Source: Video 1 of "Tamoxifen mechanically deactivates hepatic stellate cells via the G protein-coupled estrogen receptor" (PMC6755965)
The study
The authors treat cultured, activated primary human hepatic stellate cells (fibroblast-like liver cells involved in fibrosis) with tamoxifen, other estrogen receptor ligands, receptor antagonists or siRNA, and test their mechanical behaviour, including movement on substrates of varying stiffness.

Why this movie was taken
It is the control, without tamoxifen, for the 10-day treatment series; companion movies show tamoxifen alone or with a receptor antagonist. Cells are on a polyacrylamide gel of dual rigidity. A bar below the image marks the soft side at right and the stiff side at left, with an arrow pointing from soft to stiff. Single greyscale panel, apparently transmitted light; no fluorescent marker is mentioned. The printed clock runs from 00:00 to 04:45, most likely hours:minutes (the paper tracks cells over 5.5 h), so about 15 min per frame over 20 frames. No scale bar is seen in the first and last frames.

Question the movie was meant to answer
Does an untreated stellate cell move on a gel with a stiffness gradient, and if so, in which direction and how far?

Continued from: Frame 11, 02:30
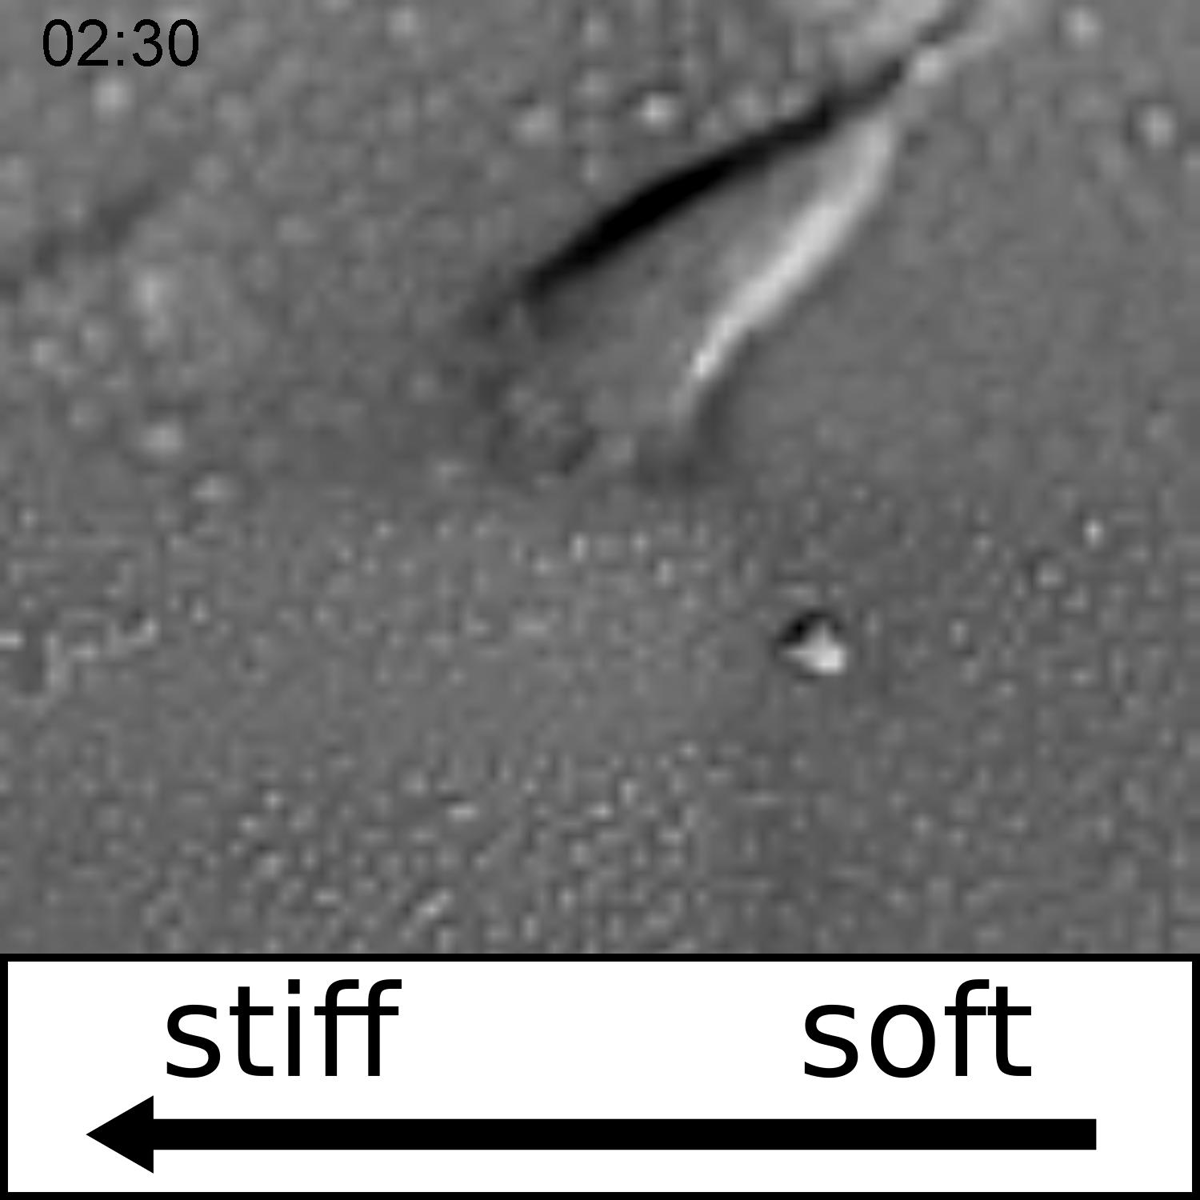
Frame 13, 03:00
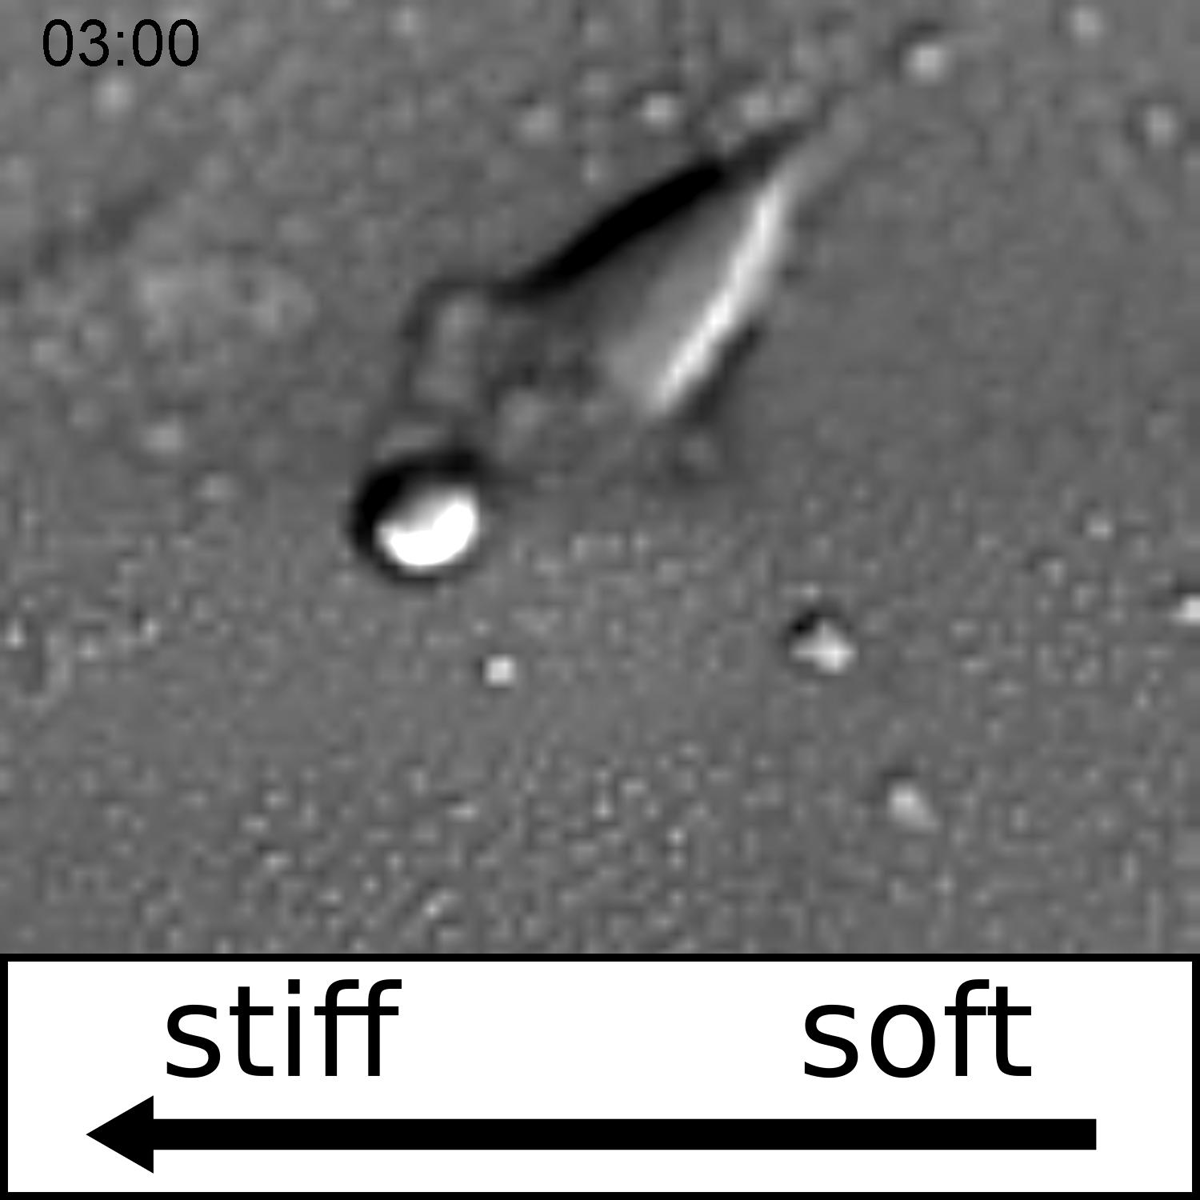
The stellate cell is now moving its body toward the stiff side, coupling rear retraction to renewed front protrusion. The rear acts first: by 02:45 it has pulled in sharply, leaving a bright knob and a thin strand behind it that resembles a retraction fibre. The knob then merges into a tapered tail by 03:00, probably as released rear cytoplasm is drawn into the body. The front gains a little by 02:45, then pushes out a thin, well-outlined lobe on the stiff side, while the gel particle shifts slightly the other way.

This front advance supports the migration reading over simple contraction. Myosin-driven release of soft-side adhesions, with actin assembly at better-held stiff-side ones, would explain the sequence. However, a thin fringe at the front's soft-side corner stays nearly in place, so detachment is uneven, and one cell cannot exclude ordinary persistent migration.

The refractile body touching the front arrives only after 02:45, along with smaller specks, so it is probably loose and cannot have triggered the earlier retraction.

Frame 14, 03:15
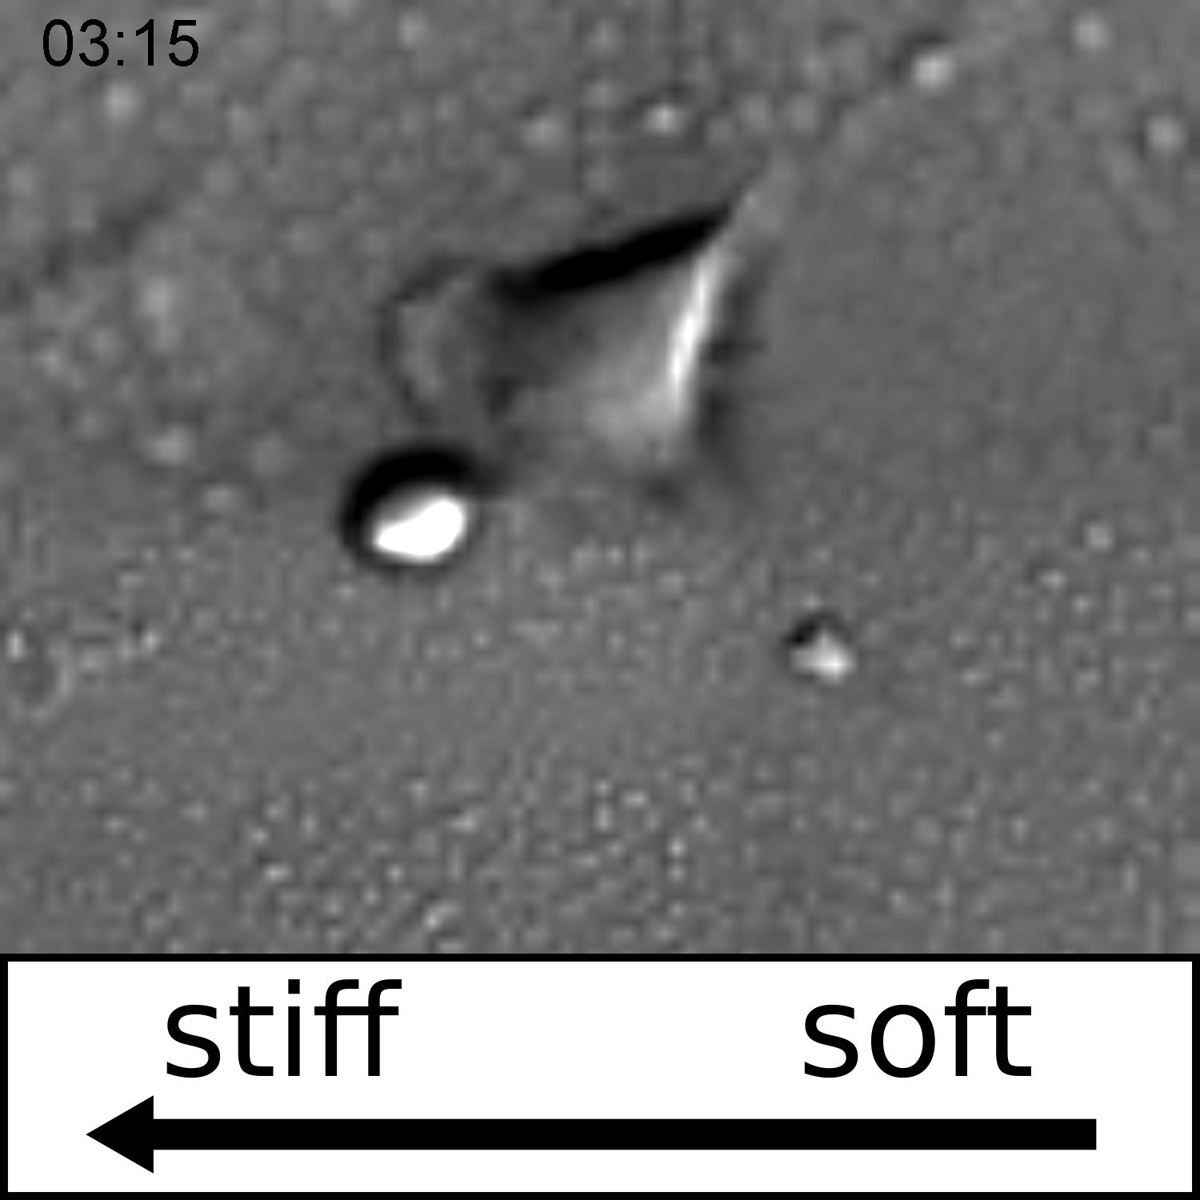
The stellate cell keeps moving stiffward, still pulling its rear in faster than it extends its front. The tapered tail shortens sharply, leaving a faint strand along its former path, probably a retraction fibre or membrane residue where adhesions released unevenly. Meanwhile, the thin lobe rounds into a small lamella and advances stiffward by roughly a third of the tail's stiffward shift, against the slight softward shift of the gel particles. This second consecutive front gain strengthens the migration reading, though half of the tail's path runs across the gradient.

Because the rear outpaces the front, the body becomes a compact triangle. The front's soft-side corner barely moves, so the soft-facing margin pivots around it. Adhesions there probably still hold while myosin II gathers in the tail.

The refractile body stays against the front while the smaller specks leave, so it may be weakly attached rather than fully loose, as I suggested earlier.

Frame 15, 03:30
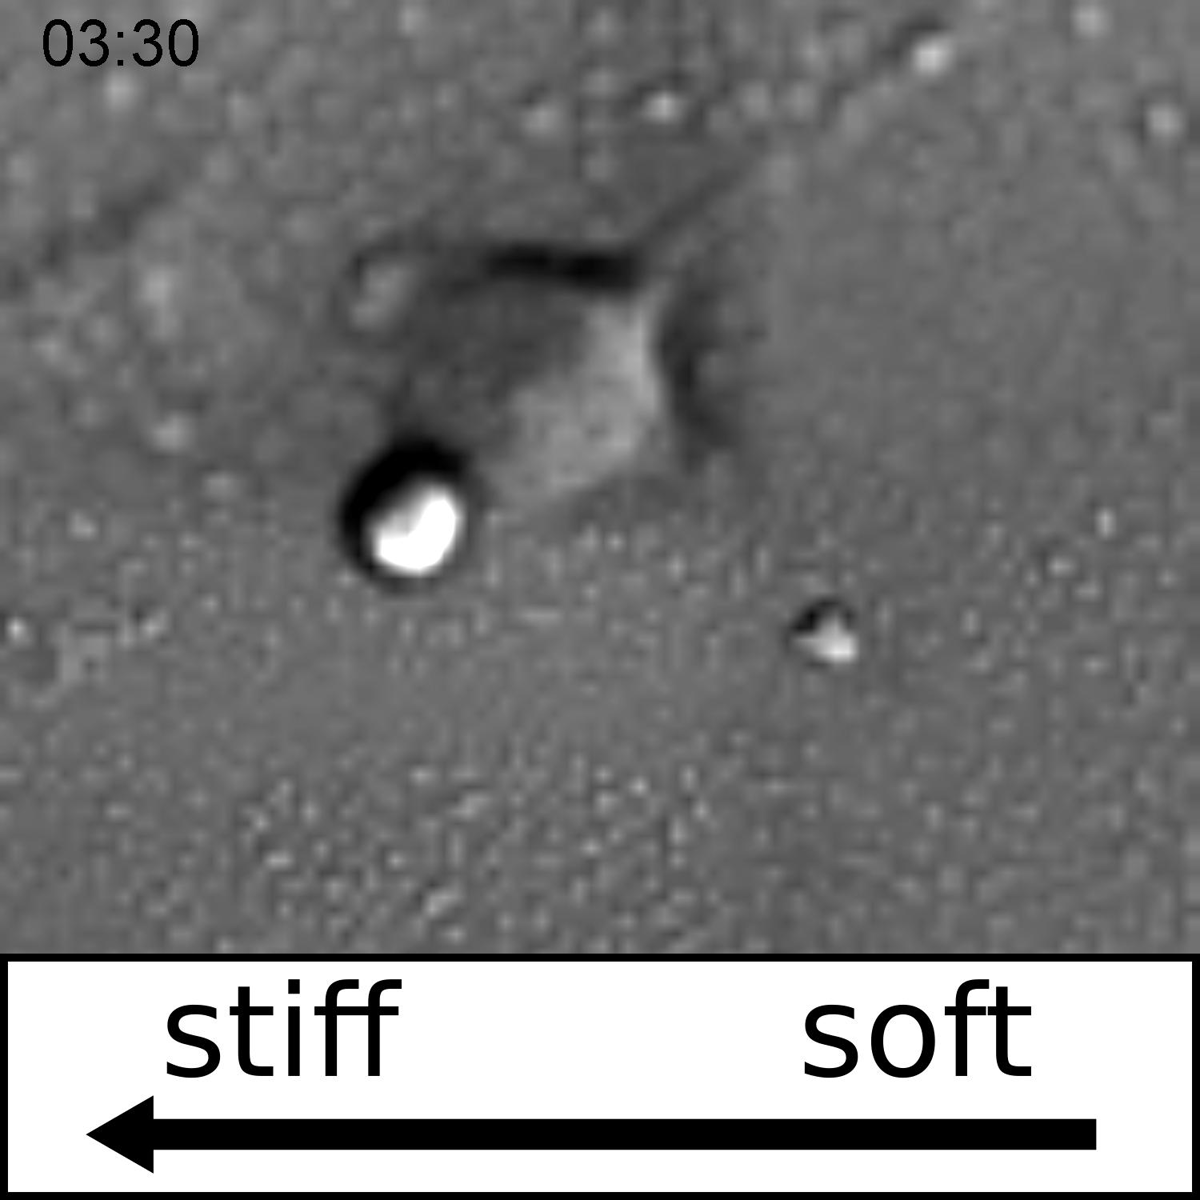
The stellate cell completes another step toward the stiff side, and its body now seems to spread and relax as the pulled tail comes in. The tail tip retracts stiffward by roughly twice the front's gain, leaving a thin strand along its old path, probably a retraction fibre. The front advances for a third consecutive interval, as a narrow lobe at its tail-side corner, while gel particles shift slightly softward. Drift therefore cannot explain the step, and migration remains a better reading than contraction alone.

The bright, taut soft-facing edge dims and the opposite margin thins, while the gel particle stays sharp, so focus loss is unlikely. Tension stored in the tail has probably fallen as its adhesions released, letting cytoplasm flow forward and the cell flatten.

The thicker body at the soft-side corner also moves stiffward, leaving a faint fringe, so the corner is no longer the fixed pivot I described. The refractile body stays nearly in place as the lobe draws level with it, so the advancing front is not carrying it.

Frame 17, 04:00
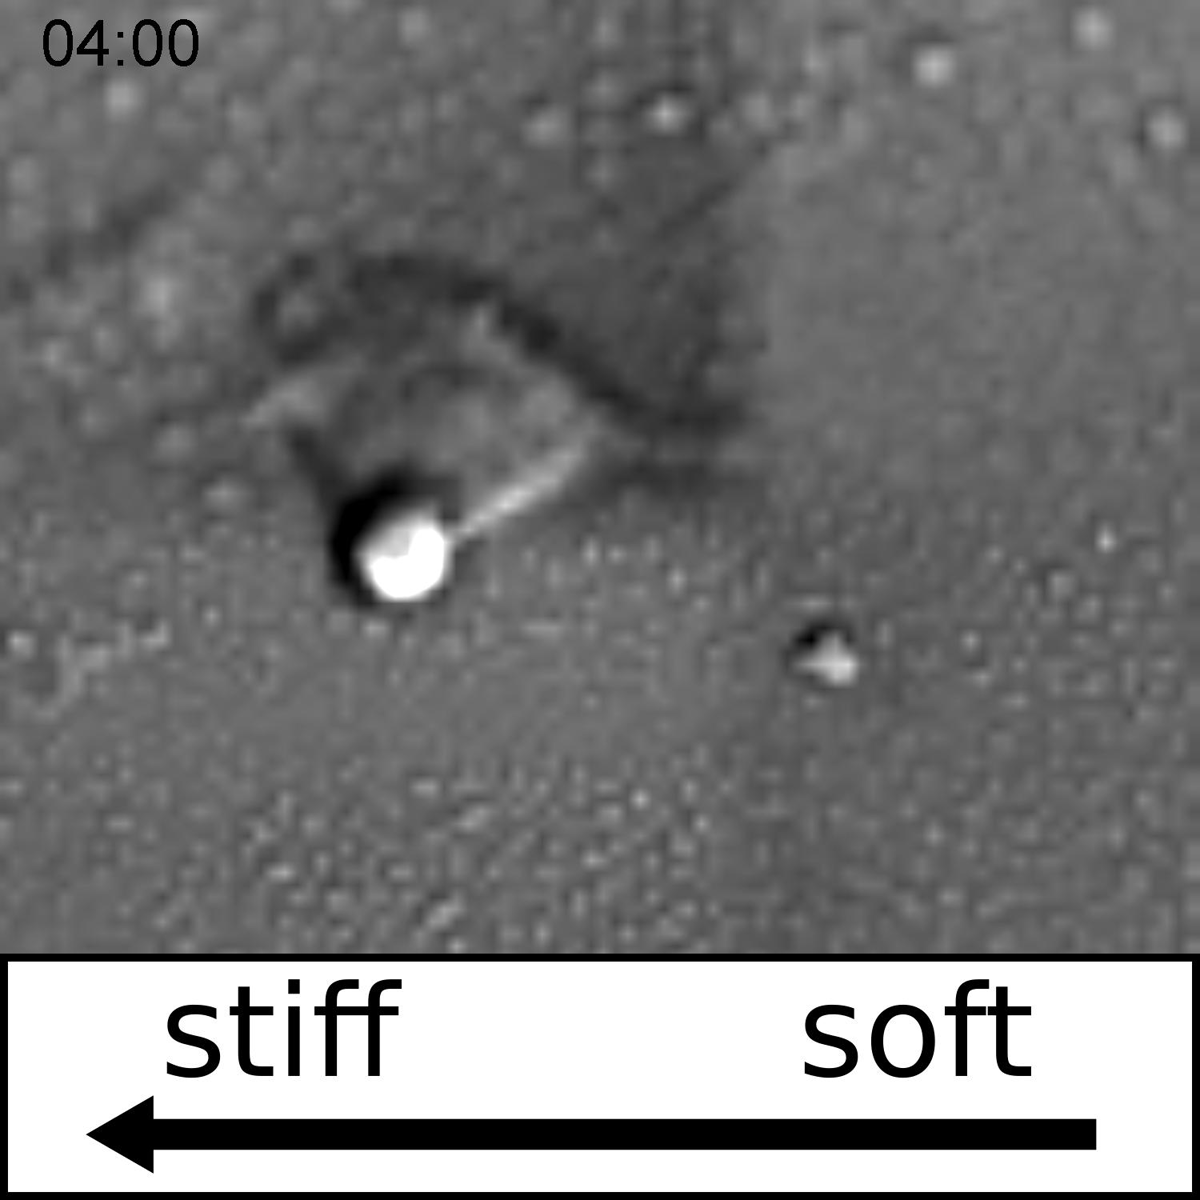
The stellate cell is now led by its front: protrusion outpaces the rear for the first time since it turned stiffward. The lobe advances stiffward through both intervals, and by 04:00 a second, pointed protrusion extends beyond the refractile body, leaving a broad, two-pronged front. Gel particles shift only across the gradient, so drift does not explain this gain. Actin assembly on newly held stiff-side adhesions probably drives it.

The rear reorganises first and follows late. By 03:45 the old tail has collapsed into the body, its strand no longer visibly joined to it, and a new soft-side apex forms, pulling in stiffward only by 04:00. Thin dark extensions remain softward of it, probably incompletely released membrane. The rear now points more directly down the gradient, which strengthens the durotaxis reading, though ordinary persistence remains possible.

A straight, bright edge now joins this apex to the refractile body, probably tensed cortex, so the relaxation I inferred at 03:30 was at most brief. That body shifts little relative to the gel, so the cell is moving past it.

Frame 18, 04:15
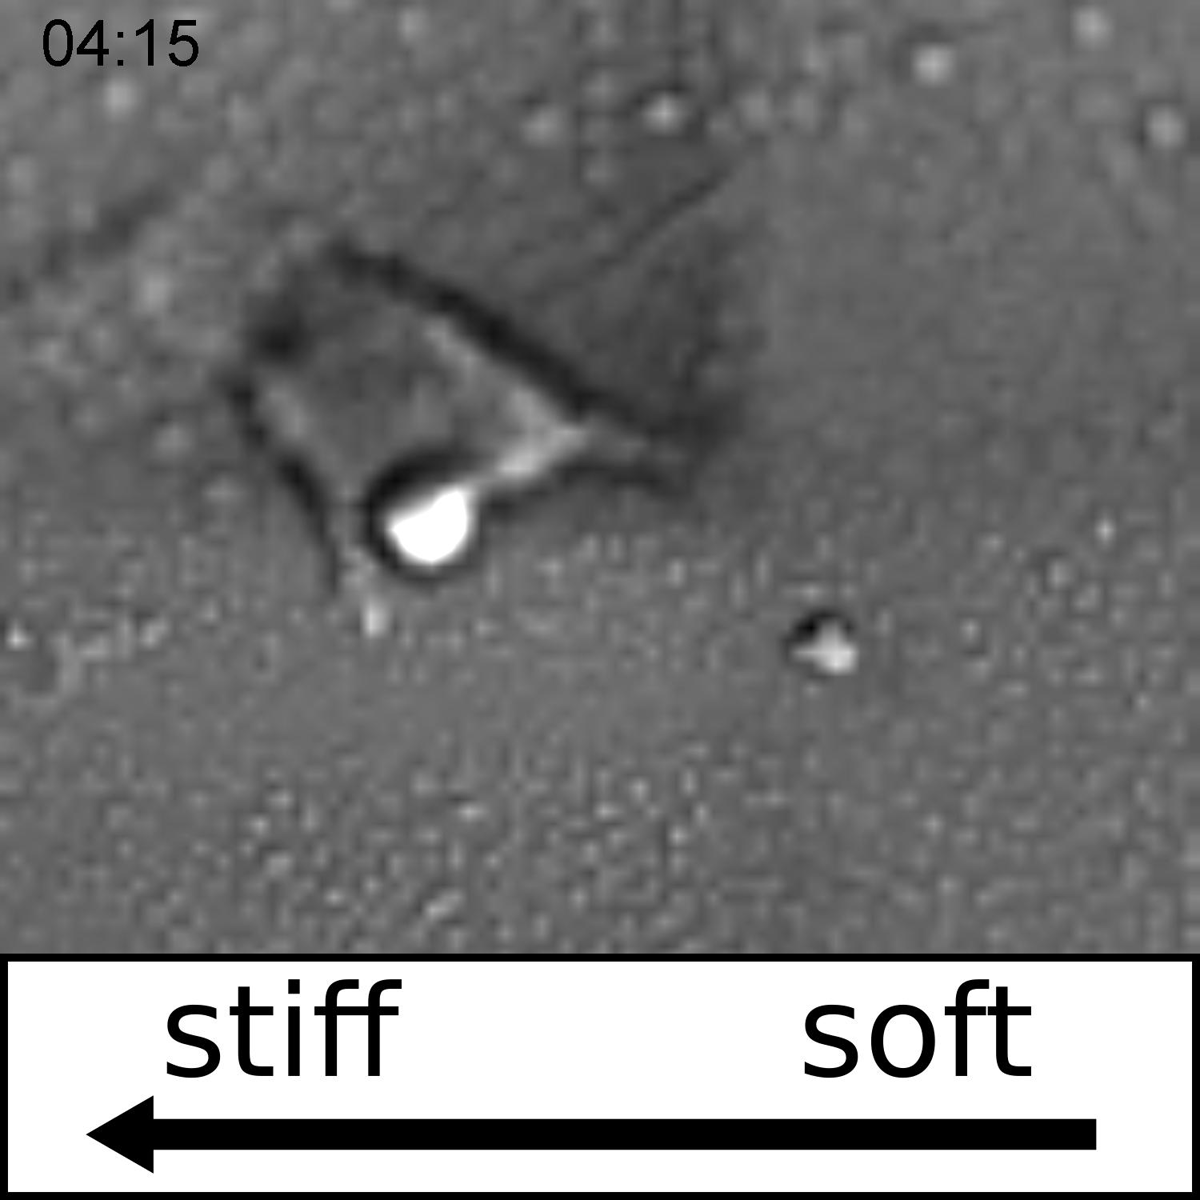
The stellate cell is consolidating its two-pronged front into one broad leading margin, while its body tightens behind it. The notch between the prongs fills, and a new edge runs past the refractile body to a thin point, possibly a newly held adhesion site. Its stiffward gain is small, so this step mainly widens the front. The soft-side apex also moves only slightly stiffward, and the short extensions behind it persist, probably still attached membrane.

The opposite long margin changes from an arch to a nearly straight line, while the bright edge between apex and refractile body shortens and thickens. Myosin II pulling between anchored corners would explain both. The refractile body moves softward along that edge, well beyond the gel particle's shift, which is mainly across the gradient. This suggests it is attached to the cell surface and drawn by cortical contraction or rearward flow, weakening my 04:00 view that the cell was simply passing it.

